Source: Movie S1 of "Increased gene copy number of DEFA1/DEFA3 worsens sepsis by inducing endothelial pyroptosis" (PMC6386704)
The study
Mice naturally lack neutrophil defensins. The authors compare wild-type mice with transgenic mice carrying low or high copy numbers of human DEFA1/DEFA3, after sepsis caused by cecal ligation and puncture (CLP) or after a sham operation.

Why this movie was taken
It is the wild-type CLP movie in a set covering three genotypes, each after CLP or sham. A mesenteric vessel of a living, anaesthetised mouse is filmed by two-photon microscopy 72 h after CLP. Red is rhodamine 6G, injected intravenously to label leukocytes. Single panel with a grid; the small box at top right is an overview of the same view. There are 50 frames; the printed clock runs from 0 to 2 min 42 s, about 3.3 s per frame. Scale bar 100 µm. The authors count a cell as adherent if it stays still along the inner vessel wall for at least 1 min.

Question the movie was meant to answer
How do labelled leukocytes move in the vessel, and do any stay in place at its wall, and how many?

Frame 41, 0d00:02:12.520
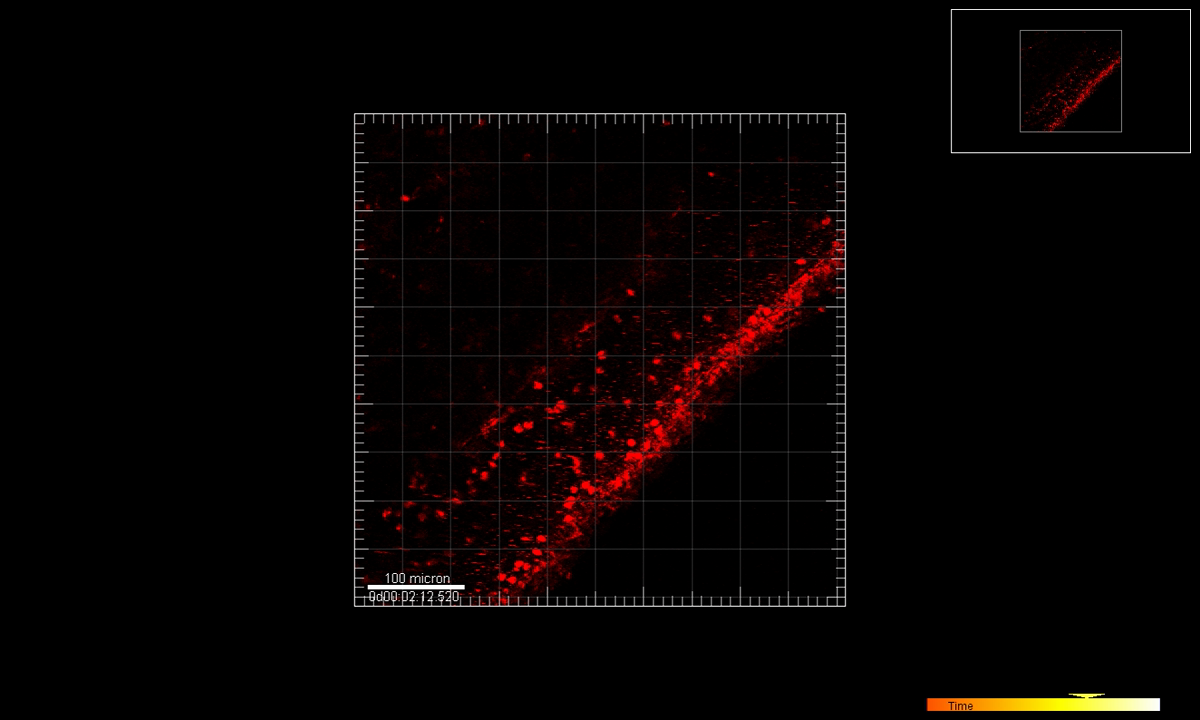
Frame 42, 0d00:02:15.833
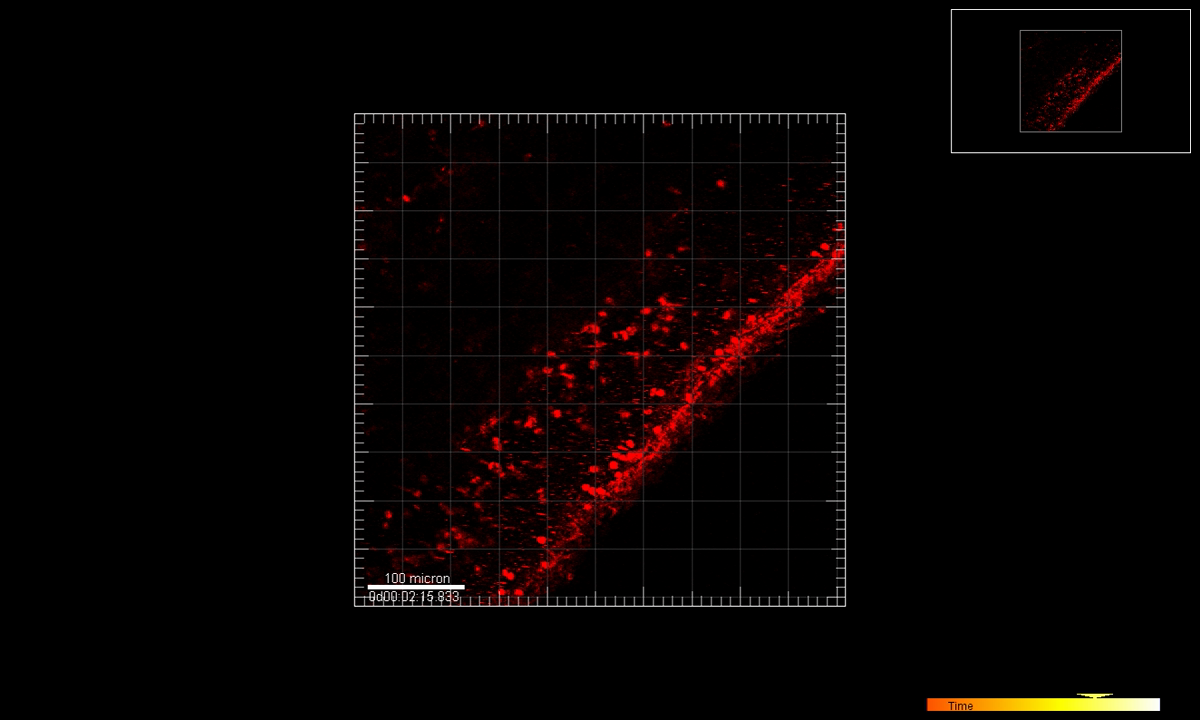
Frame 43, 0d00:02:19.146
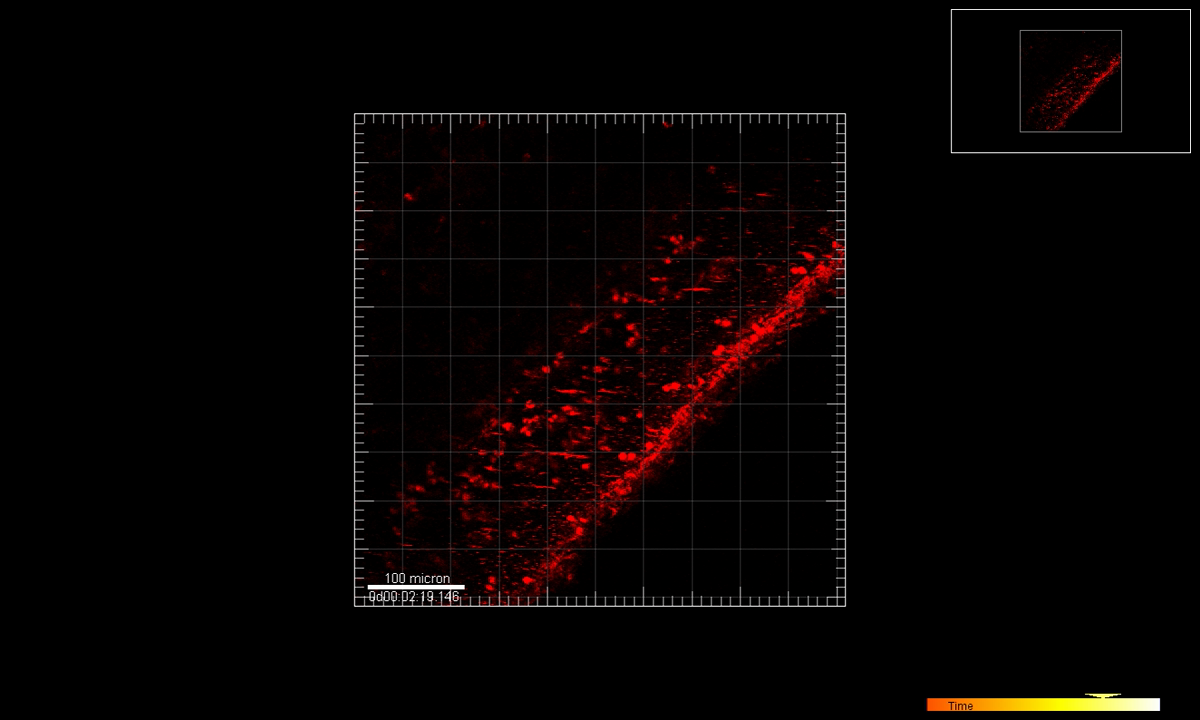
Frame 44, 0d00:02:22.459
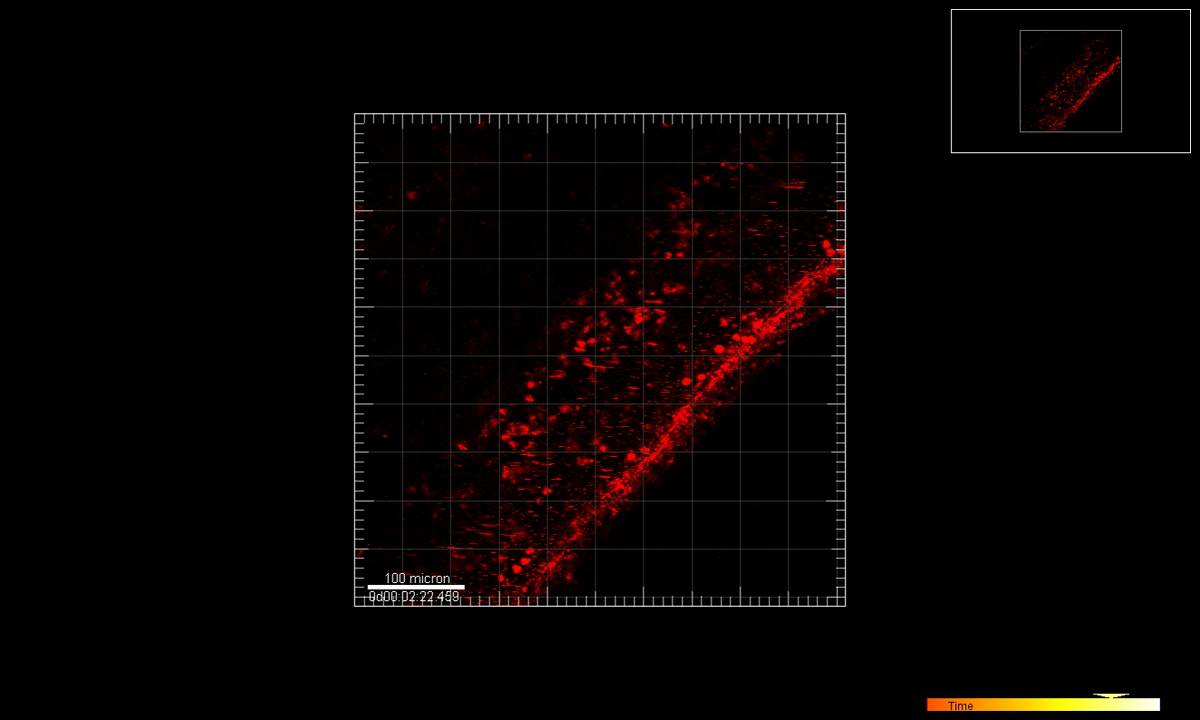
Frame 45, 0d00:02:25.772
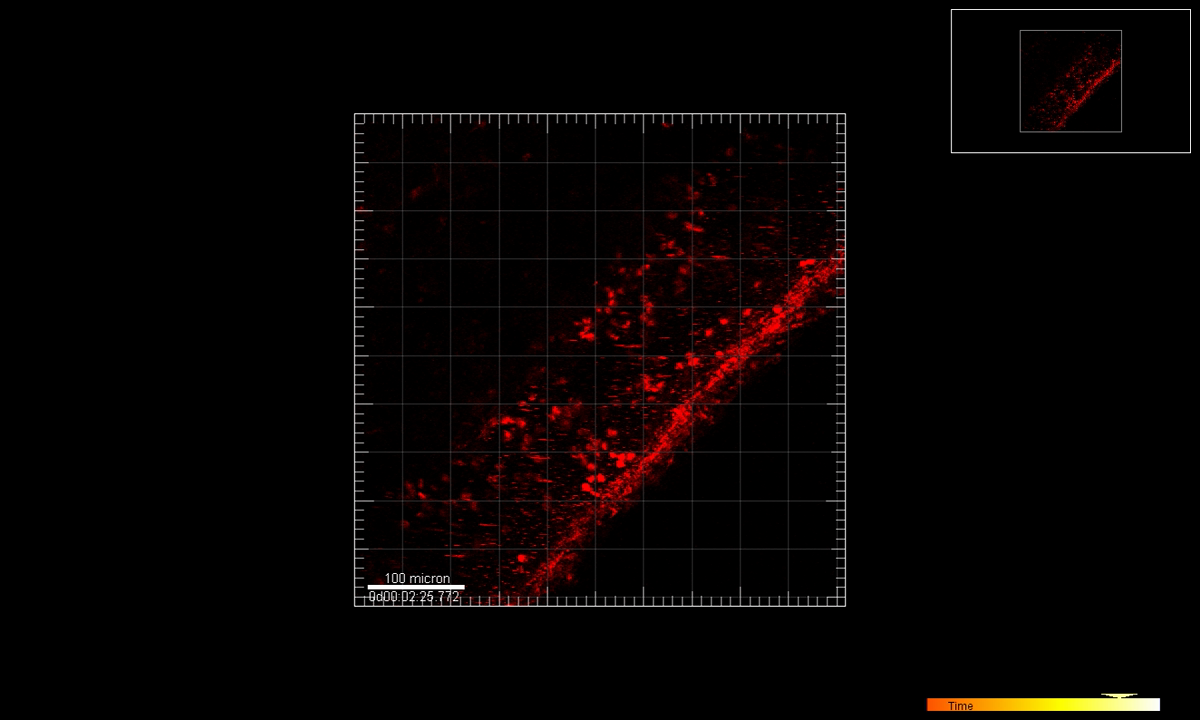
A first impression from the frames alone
Abrupt surge of rounded leukocytes across the vessel width, with a weaker precursor at 46-50 s. Frames show: at 132 s about two dozen round bodies appear through the lumen within one 3.3 s interval. Numbers stay raised, though less dense, to 162 s; a smaller scatter is seen at frames 15-16. Knowledge: cells in central flow are normally too fast to be drawn round. Inference: shear may have fallen, a leukocyte-rich bolus may have arrived, capture may have risen on the vessel roof or floor, or repeated laser exposure of rhodamine-loaded wall may have activated endothelium. The abrupt onset suits flow or supply better than gradual endothelial activation.

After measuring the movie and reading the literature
Waves of white cells accompany tissue shifts
In one film of a septic mouse's gut vessel, each of three small shifts of the tissue was accompanied by a short wave of labelled white cells that peaked seconds later, but whether the movement sent the cells or partly just brought them into focus is untested.

What is missing comes first: the movie has no velocity trace, plasma dye or depth data, so cause cannot be tested, and only about 30 s follow the surge, so the authors' 1-min adhesion rule cannot be applied to its cells.

The surge itself is real. Rounded labelled bodies inside the vessel number 0-9 per frame through frame 40, then 16-25 at frames 41-45, falling to 7-13 by frames 48-50. It builds over about three frames. The 46-50 s event is present but small, 7 bodies per frame, similar to frames 6 and 12.

Two things were missed in stills. First, the earlier event travels: a packet enters at lower left, crosses the field and is gone by frame 18, at roughly 30 µm/s. The main surge also starts at lower left, but its frame-to-frame correlation is strongest near zero lag, so its speed is not established.

Second, tissue movement accompanies the waves. In 3 of 3 wall shifts of at least 2 px, lumen signal peaked about two frames later; r = 0.87, or 0.74 without the big event, above every circular shift tried. Against a simple cause-then-effect reading, the lumen starts rising in the same frames as the shift, and a small rise at frames 20-22 has none.

Focus therefore remains a serious rival. Landmarks match poorly at frames 39-44, when counts peak. By frames 45-47 they match as well as earlier while 12-23 bodies remain, so the stated refutation, a shift lasting the whole surge, is not met; a small depth offset is not excluded. Flow did not stop completely, since thin streaks do not fall, but thicker objects and a modest speckle change leave partial slowing open. More capture is unlikely given fast onset and decay; still, seven lumen spots were occupied in at least 6 of the last 10 frames, none in 8.

None of five other movies shows such a surge, and none shows a comparable abrupt shift, so the link is untested there.

The passages and figures examined do not report it. Fig. 2A shows, by eye, this vessel at 0, 3 and 60 s, before the surge; Fig. S4 covers sham vessels. Tissue motion in intravital imaging is well known; what is left as new is its timing with leukocyte waves in one vessel.

Most likely a bowel or breathing movement disturbed flow and sent marginated cells through, about 50%. It is mainly a caution about short clips. Fast line scans and a z-stack during gentle displacement would settle it.

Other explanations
1. Focal plane moved, exposing cells already at roof or floor: 30% as main cause. For: same-frame onset; tissue match only 0.57-0.66 at f39-44; 2-3 px offset left to f50. Against: match recovers to 0.75-0.81 at f45-47 (wall 0.97-0.98), within the earlier range, with 23, 12, 12 bodies still there; f37 matches badly (0.56) without a surge; f13-18 travels. A small z offset is not excluded.
2. Flow slowed so passing cells look round: 12%. For: thick objects reach 0.42-0.57 of shaped objects; vertical speckle correlation at 3 px rises from 0.25 to 0.34. Against: streak counts do not fall. Partial slowing is not excluded and could be the mechanical effect itself.
3. Raised capture or laser activation of endothelium: 4%. The authors' 1-min test cannot be applied: only about 30 s follow onset. For: 7 lumen spots occupied in at least 6 of the last 10 frames against 0 in f21-30; lasting spots at the bright wall go 4, 4, 6, 8 over successive windows. Against: none occupied in 8 of 10; 28 of 199 object-sightings remained two frames later (chance overlap not estimated); fast onset and decay.
4. Supply fluctuation unrelated to motion: 3%. For: f20-22. Against: 3 of 3 shifts.
5. Display or splice artefact: 1%. Wall mean 68-81, off-vessel background steady.

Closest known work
Nearest opened: PMC7187339 (passages), a review: peristalsis, breathing and vascular tone move tissue unpredictably in two-photon intravital imaging. Same: the motion. Differs: treated as an artefact; the passages read do not describe cell waves. PMC1550823 (opened): CLP rats, leukocyte rolling and erythrocyte velocity in liver venules over hours; no second-scale packets. Not opened, abstracts only: PMC6037484 and PMC3543396, motion correction and filtering; PMC4152173, airway distension and sustained venular adherence. Left as new: only the timing of leukocyte waves with displacement in one vessel. That low shear favours rolling is established knowledge.

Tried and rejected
Splice or brightness change: rejected. Focus shift for the whole surge: not supported at f45-47, still open at f40-44. Complete flow stop: streaks do not fall. One-minute arrest of surge cells: not testable, too little movie left; before the surge no lumen object passed in windows starting f1, f11 and f21, while the same test found 4-6 wall spots. Individual tracking at 3.3 s was ambiguous. The first velocity-null script returned no output; a simpler one was run. No published displacement-linked wave found.

